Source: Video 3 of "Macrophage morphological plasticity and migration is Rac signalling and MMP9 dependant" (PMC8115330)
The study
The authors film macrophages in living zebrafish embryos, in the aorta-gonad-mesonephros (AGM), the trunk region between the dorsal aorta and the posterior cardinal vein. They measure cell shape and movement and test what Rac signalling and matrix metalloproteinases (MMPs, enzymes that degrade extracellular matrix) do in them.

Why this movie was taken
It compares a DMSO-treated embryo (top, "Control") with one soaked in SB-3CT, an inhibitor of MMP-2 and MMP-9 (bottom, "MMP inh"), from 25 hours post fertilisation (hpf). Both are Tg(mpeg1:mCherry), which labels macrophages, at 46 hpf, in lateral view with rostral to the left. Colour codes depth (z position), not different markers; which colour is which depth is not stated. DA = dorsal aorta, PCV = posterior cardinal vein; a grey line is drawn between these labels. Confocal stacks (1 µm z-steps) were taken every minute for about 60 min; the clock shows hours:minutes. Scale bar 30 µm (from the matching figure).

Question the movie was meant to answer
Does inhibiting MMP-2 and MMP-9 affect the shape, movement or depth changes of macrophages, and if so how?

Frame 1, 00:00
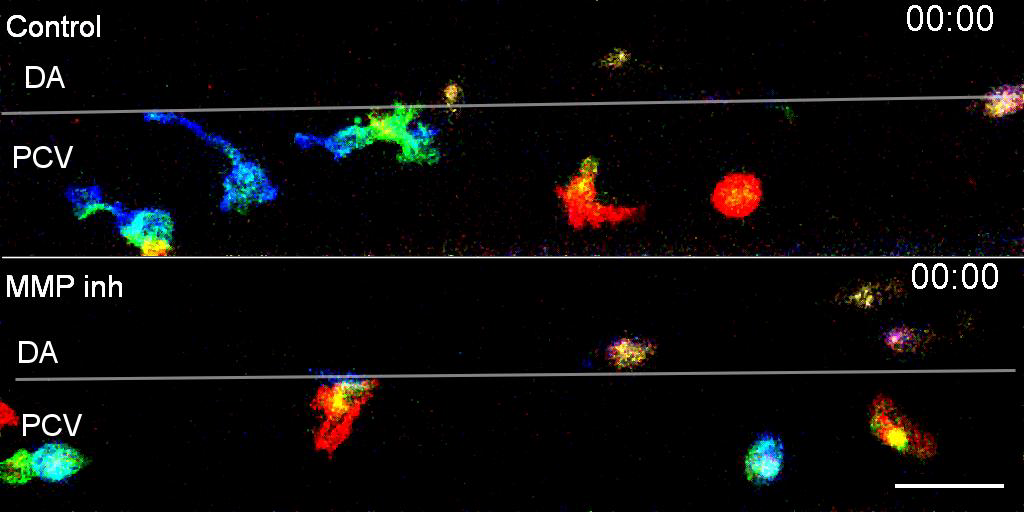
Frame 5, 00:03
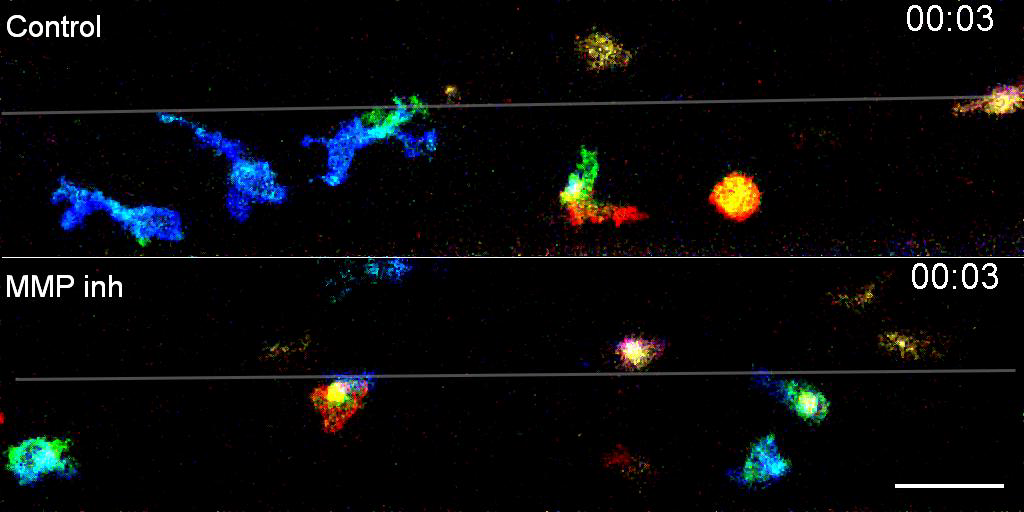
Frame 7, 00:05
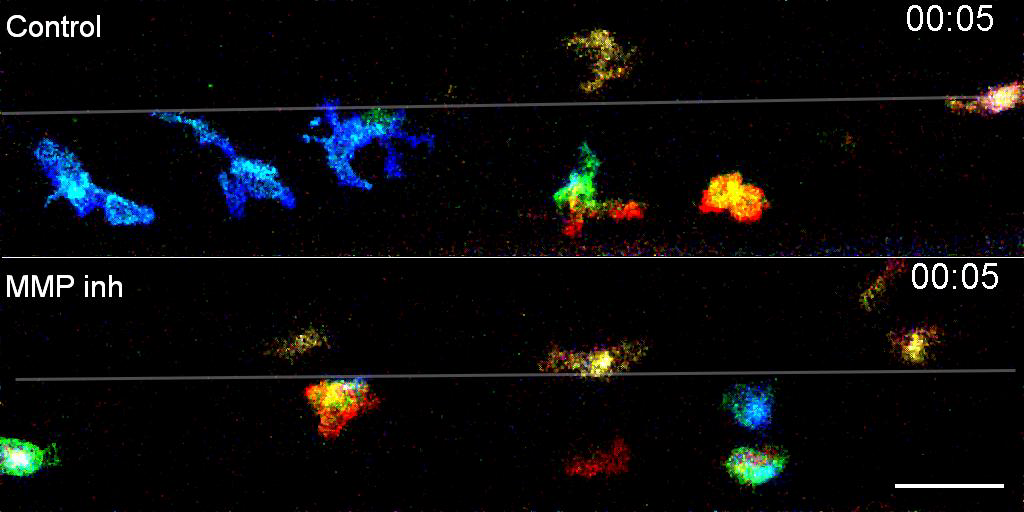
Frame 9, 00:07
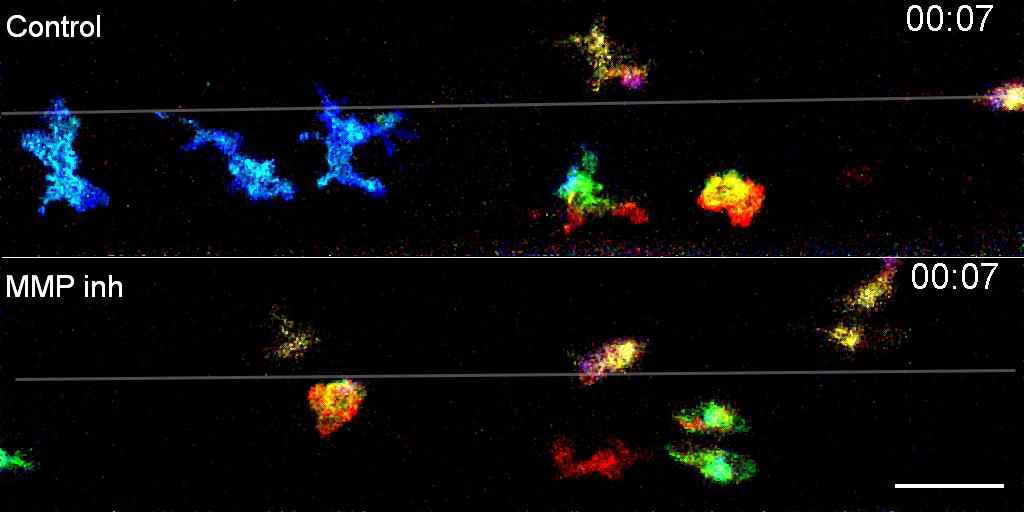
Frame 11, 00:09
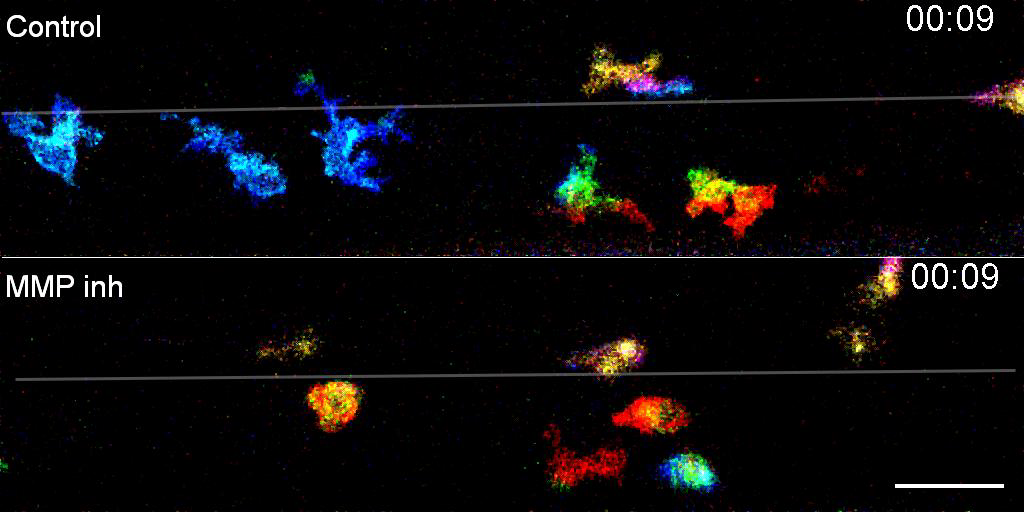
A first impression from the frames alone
Vein-side macrophages drift in opposite directions: caudally in the control, rostrally with SB-3CT. Seen: in the control, the third cell, the thin-armed cell and the caudal body from the former sphere all end more caudal (roughly 15–60 µm). The two most rostral cells show little net travel. In the treated embryo, nearly all vein-side runners go rostrally. One aortic-side cell in each embryo also moves rostrally, roughly 100 µm in the treated one. Known: venous blood flows rostrally and aortic blood caudally. Inference: adherent control cells and aortic-side cells may creep against local flow, whereas treated vein-side cells go with it. The drug effect may then be a loss of grip or upstream guidance, not simply faster crawling. The notes treat speed and shape but do not compare direction.

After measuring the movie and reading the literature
Drug-treated macrophages run headward, with venous flow
In one fish embryo given an MMP blocker, all three fast compact macrophages near the vein moved towards the head, the direction of venous blood flow that the paper already reports; the opposite tailward drift in the single control embryo is small and is not seen in the paper's larger control sample.

The test that would settle the cause, stopping the heartbeat with the vessels marked, cannot be made from these movies. What follows is what can be seen, in one embryo per condition.

Macrophages beside the vein can sit in the tissue between the vessels or be exposed to blood. The first reader saw control cells end nearer the tail and treated cells run towards the head, and proposed that the inhibitor removes upstream guidance or grip.

The displacements are there. In the control embryo 6 of 6 vein-side tracks ended tailward, by 5 to 54 µm, two of them by almost nothing and two from one parent body. In the treated embryo 3 of 3 fast compact cells ran headward, by 236, 169 and 76 µm at about 5-10 µm/min. Cells in one panel move independently, so the stage did not drift.

The two halves have different standing. Headward running is the paper's own result: it says that treated cells went along the vein with the blood flow, with directionality rising from 0.27 to 0.66, and partly inside the bloodstream. In Fig. 4h, digitised by eye, 11 of 14 end points are headward and 3 are not. The tailward drift of controls is not supported by the larger sample: in Fig. 4g 8 of 17 end points are headward, with a mean of +4 ± 7 µm, and Fig. 3g controls go both ways. The Fig. 2g rose plot has somewhat more tailward counts, but the paper reads it as no directionality.

Nor does headward running need the drug. In Video 2 one untreated cell waits, then runs 62 µm in six minutes, and one Rac-inhibited cell covers 148 µm in two. In Video 1 one faint cell moves about 31 µm headward in seven minutes. These are three cells, so they show that it can happen, not how often.

The best account is that cells exposed to venous flow go with it, and that the inhibitor leaves more cells exposed. That is inferred. Some measurements fit it less well: the treated cell on the line moves headward at only 1.6 µm/min, and the third runner starts on the aortic side. Weaker grip may be part of the cause and cannot be separated. Upstream guidance is unlikely; a review I read knows it for other leukocytes, and for macrophages only against interstitial flow. Nothing solid is left as new, and I score it low.

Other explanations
1. Loss of active upstream guidance (controls creep against flow, the drug abolishes this): ~7%. For: 6 of 6 control tracks in this embryo end caudal. Against: Fig. 4g, eye-digitised, has 8 of 17 rostral, mean +4.4 ± 6.7 µm, p=0.46; Fig. 3g controls spread both ways; text reports no directionality. The deciding test, stopping flow, is not available.
2. Weaker grip on the vein wall, with round cells rolling or crawling downstream: compatible with the best explanation and not separable from it here; about 40% as a component of it.
3. Faster amoeboid crawling without help from flow: ~12%. For: the paper reads it as amoeboid; the slow cell on the line; 3 of 14 treated end points caudal. Against: strong rostral bias and the jumps.
4. Stage drift or embryo orientation: <3% (independent motion; rostral left in Methods).
5. Sampling: the likeliest source of the control half of the contrast, with one embryo and six tracks.

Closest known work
PMC8115330 (source, opened): nearest; same cells and drug, already states and plots migration with venous flow under SB-3CT. Left over: only a small caudal drift in one control embryo, which the paper's own pooled controls do not show. So nothing solid is left as new.
PMC10651737 (review, passages read): upstream or downstream leukocyte crawling depends on integrins; no work then showed monocytes moving upstream along endothelium, but matrix-resident macrophages can move against interstitial flow. No MMP inhibitor in the passages read.
PMC5493593 (keyword passages only): hif-1α mutants have impaired macrophage mobilisation from the AGM; nothing on flow direction found.
PMC10503216 and PMC5741619 (search abstracts only, not opened): neutrophils and marginal zone B cells moving against flow; different cells, no MMP.

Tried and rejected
Stage drift: rejected, cells in one panel move independently. Rostral runs unique to SB-3CT: rejected, by one DMSO cell in Video 2, one Rac-inhibited cell and one faint Video 1 cell. General caudal bias of controls: not supported by Figs 4g and 3g. The first tracking script crashed; the second swapped or merged cells at crossings, replaced there by centroids and frame sheets. The Video 1 peak finder locked onto a neighbouring cell at frames 29-36, so only frames 37-44 are used. Searches for MMP inhibition with macrophage flow direction found only the source paper.

